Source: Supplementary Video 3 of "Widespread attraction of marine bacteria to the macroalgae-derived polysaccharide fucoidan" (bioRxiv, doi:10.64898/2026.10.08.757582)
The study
The authors use microfluidic assays to measure how marine bacteria behave, survive and grow when exposed to fucoidan, a sulfated polysaccharide from brown macroalgae that has been reported to have antibacterial activity.

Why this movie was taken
It belongs to a live-dead test of Pseudoalteromonas sp. ASV16. Cells were loaded into microchambers (50 × 50 × 1 µm) beside a perfusion channel and supplied with artificial seawater containing 1 mg/mL Fucus vesiculosus fucoidan (commercial according to the Results, AEX-purified according to the Methods). Imaging used a 40x objective and an mCherry filter. Propidium iodide marks membrane-compromised (dead) cells; the Methods say it was added at the end of incubation. The frames are tinted red, and whether this is the propidium iodide channel is not stated. The view is probably one microchamber; the two small squares in it are not named. The printed clock runs from 00:00 to 48:00, apparently hours:minutes, so about 10 min per frame (289 frames). No scale bar is visible.

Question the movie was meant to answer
What happens to the cells, their movement and their viability during prolonged exposure to a high concentration of fucoidan?

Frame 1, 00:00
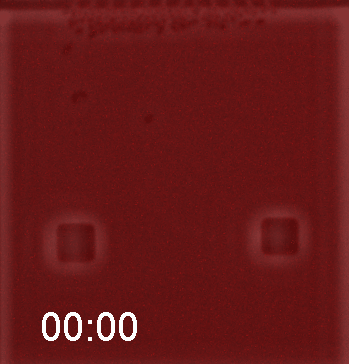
Pseudoalteromonas is a Gram-negative marine bacterium, typically a rod driven by a polar flagellum. Here strain ASV16 lives in a chamber only 1 µm deep, which holds cells in roughly a single layer, while solutes diffuse in from the perfusion channel, probably beyond the crowded edge. The two squares are probably pillars supporting the roof. Seawater supplies the ions the cells need, and fucoidan, a large, negatively charged sulfated polymer, is the added challenge. It could disturb the envelope, perhaps by binding the divalent cations that stabilise the outer membrane; it could aggregate cells or hinder swimming; or, if the strain can degrade it, it could feed growth. The experiment asks which outcome prevails over 48 hours. Propidium iodide enters only cells with breached membranes and fluoresces on nucleic acid.

At the start the population is sparse and uneven: small dark bodies, probably bacteria, crowd along the edge, while only a few single or paired cells sit deeper inside and most of the chamber is empty. No cell stands out as propidium iodide-bright; the fine specks look like camera noise. That does not establish viability, because the dye may not yet be present, and one frame cannot reveal swimming.

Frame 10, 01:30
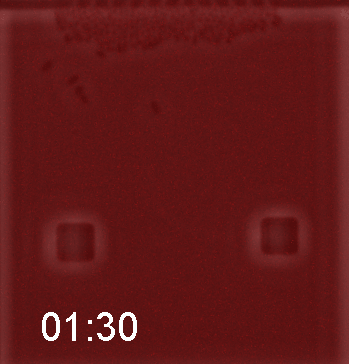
The edge colony is gaining cells despite the fucoidan, so there is no sign of early growth arrest or widespread lysis. The packed layer spreads inward until it is roughly twice as deep, and its countable cells rise from about 55 to 80 in the first 20 minutes and to about 110 by 01:30.

The isolated cells do grow. The lone cell deeper inside lengthens steadily from about 1.5 to 2.0 µm at constant shape, a pace that would double its area in about four hours, and the small cluster resolves into about three bodies, probably by a division. Growth at that pace is too slow to double the crowd in 90 minutes, so most of its early gain probably comes from cells arriving or being pushed in from the channel mouth. What feeds the growth is unclear: fucoidan, impurities in it, or stored reserves.

These cells creep only a few body lengths, probably confined by the roof or loosely attached. A dark body near one pillar only at 00:30 may be a swimming or drifting cell. No cell is propidium iodide-bright, which remains inconclusive if the dye is not yet present.

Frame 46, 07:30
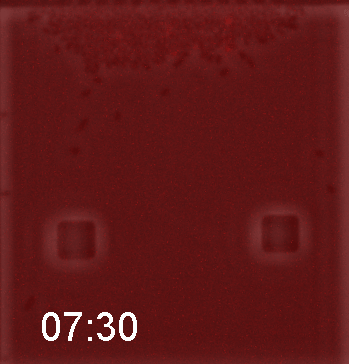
The cells are clearly dividing in fucoidan while a few in the crowd begin to lose membrane integrity. The lone cell deep in the chamber elongates to about 2.5 µm and splits in two at 02:30. One daughter, followed throughout, grows from about 1.3 to 2.5 µm and splits again at 07:10, a cycle of about 4 hours 40 minutes. Other single cells ahead of the front also appear as pairs, so at least these cells find usable nutrients or reserves and are not arrested.

The packed layer keeps deepening to about 04:00, from roughly 110 to 165 countable cells, and then levels off. Its front loosens, with single cells projecting inward, and isolated cells appear deeper, including beside both side walls, by division and by swimming, drift or slow creep.

A single faint bright focus appears within the crowd at about 04:30, and about four are present by 07:30, none clearly among the scattered cells. If this is propidium iodide, the dye was already present during incubation, contrary to the Methods. Autofluorescence or dye bound to released DNA could also contribute. Most cells stay dark, so any death is patchy, perhaps from fucoidan stress, local starvation or waste in the crowd.

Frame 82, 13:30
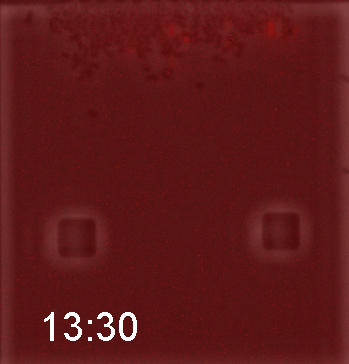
Membrane damage spreads within the crowd and then levels off, while the crowd passes its maximum and begins to shrink. Foci of likely propidium iodide signal rise from about four to eight or nine by 09:00, stay at that number until about noon on the clock, and number about seven by 13:30. Several stay in nearly the same places for hours, as expected of dead cells held among their neighbours. By 13:30 the strongest lies near one end of the layer, where the bodies also look paler, which fits cells that have lost their contents. Their blurred outlines prevent a count of dead cells, and some signal could come from DNA leaking out of lysed cells.

Countable cells peak near 175 at about 09:00 and fall to about 145 by 13:30. Pale gaps open between them, so losses now exceed any division. Lysis could open the gaps, but cells leaving for the channel would too, and the few bright foci account for only a small part of the loss. Cells moving deeper do not explain it: fewer isolated cells remain there at 13:30 than at 07:30.

Most visible cells remain dark, and isolated ones keep changing position near the pillars and walls up to at least 12:30, so some still swim or drift. Without a fucoidan-free control here, toxicity cannot be separated from starvation.

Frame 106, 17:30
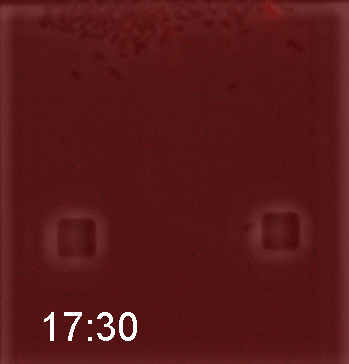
The crowd is losing cells fast, from about 145 countable cells to 85, although some survivors still grow and divide. A rod ahead of the front elongates from about 14:40 and splits into two at 16:00, so fucoidan has not stopped division after 16 hours; division simply falls far short of the losses.

The strongest patch of likely propidium iodide signal, a clump of pale bodies at one end of the layer, moves to the channel edge between about 15:00 and 16:00 and stays there. Other patches keep their places while they fade, one of them until the front has drawn back to it, so the clump moved by itself and the layer did not slide as a whole. Cells are leaving from the front and from both ends, most of them dark.

Only weak traces of the other patches remain by 17:30, and the clump's own signal is past its peak. That need not mean recovery: in another bacterium under continuous propidium iodide, lysed cells lost the stain quickly with their DNA, while intact dead cells kept it and bleaching was small (PMC5007472). Washout would also remove it.

The remaining cells are mostly dark and more separated. From about 15:20 several lie ahead of the front, and from 16:50 one sits beside a pillar. Some therefore still swim or drift inward; darkness alone does not prove they are alive.

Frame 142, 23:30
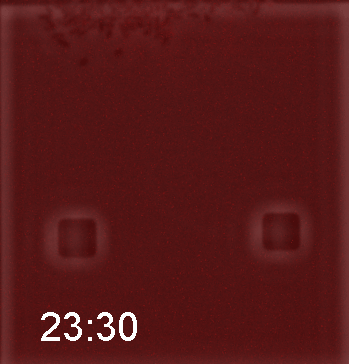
The loss nears its end: countable cells drop from about 85 to 58 by 19:00 and then hold near 55. The half of the layer that held the strongest likely propidium iodide signal empties almost completely, from roughly 25 cells to under 10 by about 20:30, while the other half falls to about 45 and stays there with wider gaps. The cells that remain there are probably better attached or more sheltered, though the movie does not show which.

The strong patch at the edge fades through 18:30 and cannot be distinguished after about 19:30. Its stained cells were probably washed into the channel, though DNA loss or bleaching could also erase the signal. No separate bright focus appears afterwards, so there is no sign of new membrane damage.

The cell beside the pillar is gone by 17:50. Another leaves the front at about 18:10, moves some 15 µm into the chamber, then lingers there, creeping sideways and slightly back until 20:00. From 20:20 to 22:20 one to three cells just ahead of the front meet, pair and part. Exploration has thus become rarer and shallower, perhaps from weaker swimming or simply fewer cells.

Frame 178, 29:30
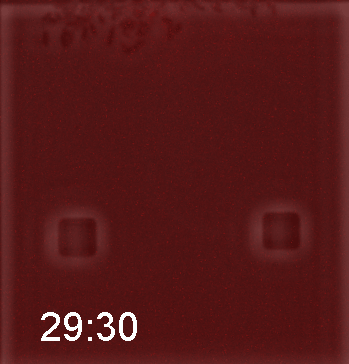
The remaining population is nearly stable, drifting only from about 53 to 46 countable cells, and its members are becoming less mobile. The crowd holds its depth as a loose group of separated rods and small clumps with wide pale gaps. Its arrangement is now partly preserved from one hour to the next, where earlier it was almost completely reshuffled, so slow creep, jostling and swimming are all subsiding. Division is not refilling the gaps, so growth is probably slow or stopped, although cells leaving for the channel would also keep the crowd sparse.

One cell lingers in nearly the same spot ahead of the front until about 25:50, as a weakly attached or barely motile cell would, and then lies back against the crowd. Exploration is rare but not over: a cell appears well inside the emptied side of the chamber at 24:00, and bodies show briefly at the side walls at 24:50 and 27:40. Each is gone ten minutes later, as a swimming or drifting cell would be.

At 29:30 a faint bright focus appears inside the crowd, close to the edge, the first since about 19:30. If it is propidium iodide, membrane damage now occurs only sporadically. Most cells remain dark, so the decline cannot be attributed mainly to death in place.

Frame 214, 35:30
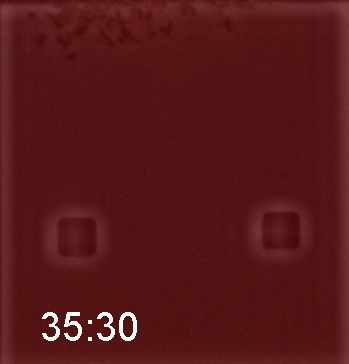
The remaining population is holding its numbers, about 45 countable cells, and a few cells still move far after 35 hours in fucoidan. The crowd keeps a similar depth as separate short rods and small clumps, whose arrangement now changes only slowly from hour to hour. Either little is dividing or dying, or slow division and arrivals from the channel balance the departures; this sampling cannot tell these apart.

Some cells probably retain motility, though drift could also move them. One lies clearly ahead of the front from 32:40 to 33:20, shifting along it. At 34:40 a body sits in mid-chamber and another near a side wall; the chamber is empty there ten minutes before and after, so the mid-chamber cell must cross well over 10 µm within ten minutes. By 35:30 one cell lies just ahead of the front and another stands apart along the edge.

Faint bright spots, barely above the noise, recur among the cells near the edge without spreading. If they are propidium iodide, membrane damage remains sporadic, while most cells stay dark.

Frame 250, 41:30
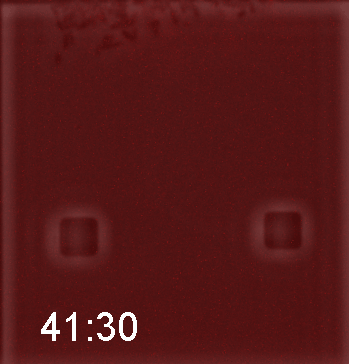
The population stays near 45 to 49 countable cells, so the balance seen at 35:30 largely persists. The clearest loss is small: the outermost cell at the end nearest the side wall is gone by about 39:20, having probably detached or drifted into the channel, and the remaining rods and clumps draw slightly together. Division is not producing a visible increase.

Most cells are now almost fixed in place, with the arrangement largely preserved from hour to hour. The cell ahead of the front keeps nearly the same position from 35:30 to 41:30, turning after about 39:20. Such persistence suggests weak attachment or little motility. Occasional movement continues: a separate cell appears farther along the front around 38:30, and at 41:10 a single body lies deep in mid-chamber, absent ten minutes before and after, as a swimming or drifting cell would be.

Faint bright spots among the cells fade out after about 38:00, so there is no new wave of membrane damage. Most cells stay dark, which fits dormancy or starvation as well as slow toxicity.

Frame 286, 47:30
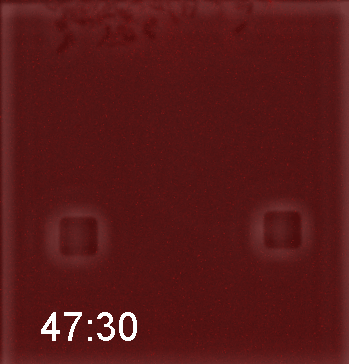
The remaining population is holding on after nearly two days in fucoidan, at a little over 40 countable cells, and it has become almost motionless. The crowd remains a loose group of short rods and clumps whose arrangement hardly changes from one hour to the next. Any division is therefore slow or offset by departures.

The lone cell ahead of the front comes into contact with a neighbour that already lay just behind it, and from about 43:30 the two form a longer, angled body that lasts to 47:30. This is contact between existing cells, so it gives no evidence of division. Another cell sits farther along the front from 44:50 to 47:30, turning gradually but shifting little, and a dark body at the side wall at 42:30 is brief. Movement is thus limited to slow creep, drift or weak motility, and no cell reaches the pillars.

No bright focus stands above the noise among the cells, so there is no sign of mass membrane failure. Most cells probably persist intact but nearly non-growing, unless dead cells are unstained or have washed away.

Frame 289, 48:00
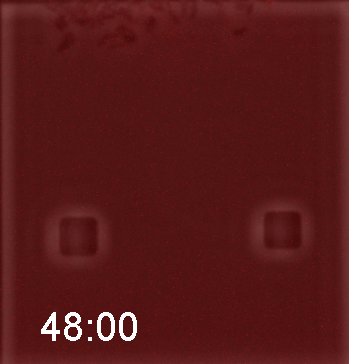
The surviving cells end the 48 hours still present and barely mobile, with no net growth or loss visible in this last half hour. The lone cell farther along the front turns to lie more nearly parallel to the open edge but hardly advances, and small bodies within the crowd shift slightly. Weak attachment and passive jostling could explain this as well as residual motility. The two touching rods ahead of the front stay in place, and the deep chamber stays empty.

No cell becomes clearly bright. If propidium iodide was already present, as the earlier patches suggested, most remaining cells probably have intact membranes; if it was added only after this frame, their viability is untested. Over the whole movie, an early increase with visible divisions gave way to heavy loss, sparse exploration and near-stasis. Prolonged fucoidan exposure did not visibly kill everything, but without a control, its inhibition cannot be separated from starvation, and washout may have hidden deaths.

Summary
Pseudoalteromonas ASV16 cells occupy a shallow chamber where nutrients and fucoidan probably diffuse in from the perfusion channel, and where division, arrivals, departures and lysis together set the population. From 00:00 to 01:30 the crowd at the presumed channel edge doubled from about 55 to 110 countable cells, faster than its isolated neighbours grew, so arrivals probably contributed. Cells divided in fucoidan: one isolated lineage split at 02:30 and 07:10, and another rod at 16:00. The crowd peaked near 175 cells at about 09:00. Bright foci, probably propidium iodide entering damaged cells, appeared within it from 04:30, reached eight or nine between 09:00 and 12:00, and were gone by about 19:30. Most of the loss fell between 12:00 and 19:00, and one half of the crowd almost emptied. About 55 cells remained at 20:00 and a little over 40 at 48:00, and these became progressively immobile. Fucoidan could have disturbed envelopes or motility, but starvation and washout fit many of the same changes.

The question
The movie answers this partly. Prolonged exposure accompanied early growth with visible division, then a loss of about two thirds of the countable cells (09:00–19:00), then a small persistent population (20:00–48:00). Movement declined: until about 20:00 the crowd was almost fully rearranged within an hour, while in the last eight hours its arrangement was largely preserved. Rare cells still crossed the deep chamber, at 34:40 and 41:10, each for a single frame; swimming itself was never resolved at these intervals. In other marine bacteria, 15 of 26 strains stopped swimming within hours of carbon starvation alone (PMC12137127), so immobility need not be a fucoidan effect. Viability is least certain. The foci suggest some membrane damage, far too few to account for the loss, and most late cells stayed dark, but the timing of dye addition conflicts with the Methods and stained cells may have lysed or washed out. Without a fucoidan-free control, the movie cannot assign the decline to fucoidan.

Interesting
First, likely membrane damage appeared inside the crowd and not clearly among scattered cells. Crowding might concentrate waste, deplete oxygen or trap dead cells, and DNA released in dense bacterial layers can stain around living cells (PMC6482146). I am fairly sure of the pattern and unsure of its cause. Varying loading density with and without fucoidan, with dye present throughout, would test it.

Second, one half of the crowd almost vanished (about 25 cells at 17:30, under 10 by about 20:30) while the other kept about 45. Local adhesion, perhaps through matrix or fucoidan-mediated clumping, could hold some cells against washout. I am confident the loss was uneven, less so that adhesion explains it. Changing flow direction, tracking inert beads and staining matrix would separate flow from attachment.

Third, the isolated lineage kept a cycle of about 4 hours 40 minutes at 1 mg/mL, and division was still seen at 16:00, yet numbers later stood still. Cells may have exhausted reserves carried from earlier growth, or fucoidan may act slowly. Isolated late cells measured about 1.9 µm, no longer than at the start, so there is no clear filamentation. I am sure of the early divisions and unsure why growth stopped. Adding a simple carbon source, or removing fucoidan, after 24 hours would separate starvation from inhibition.

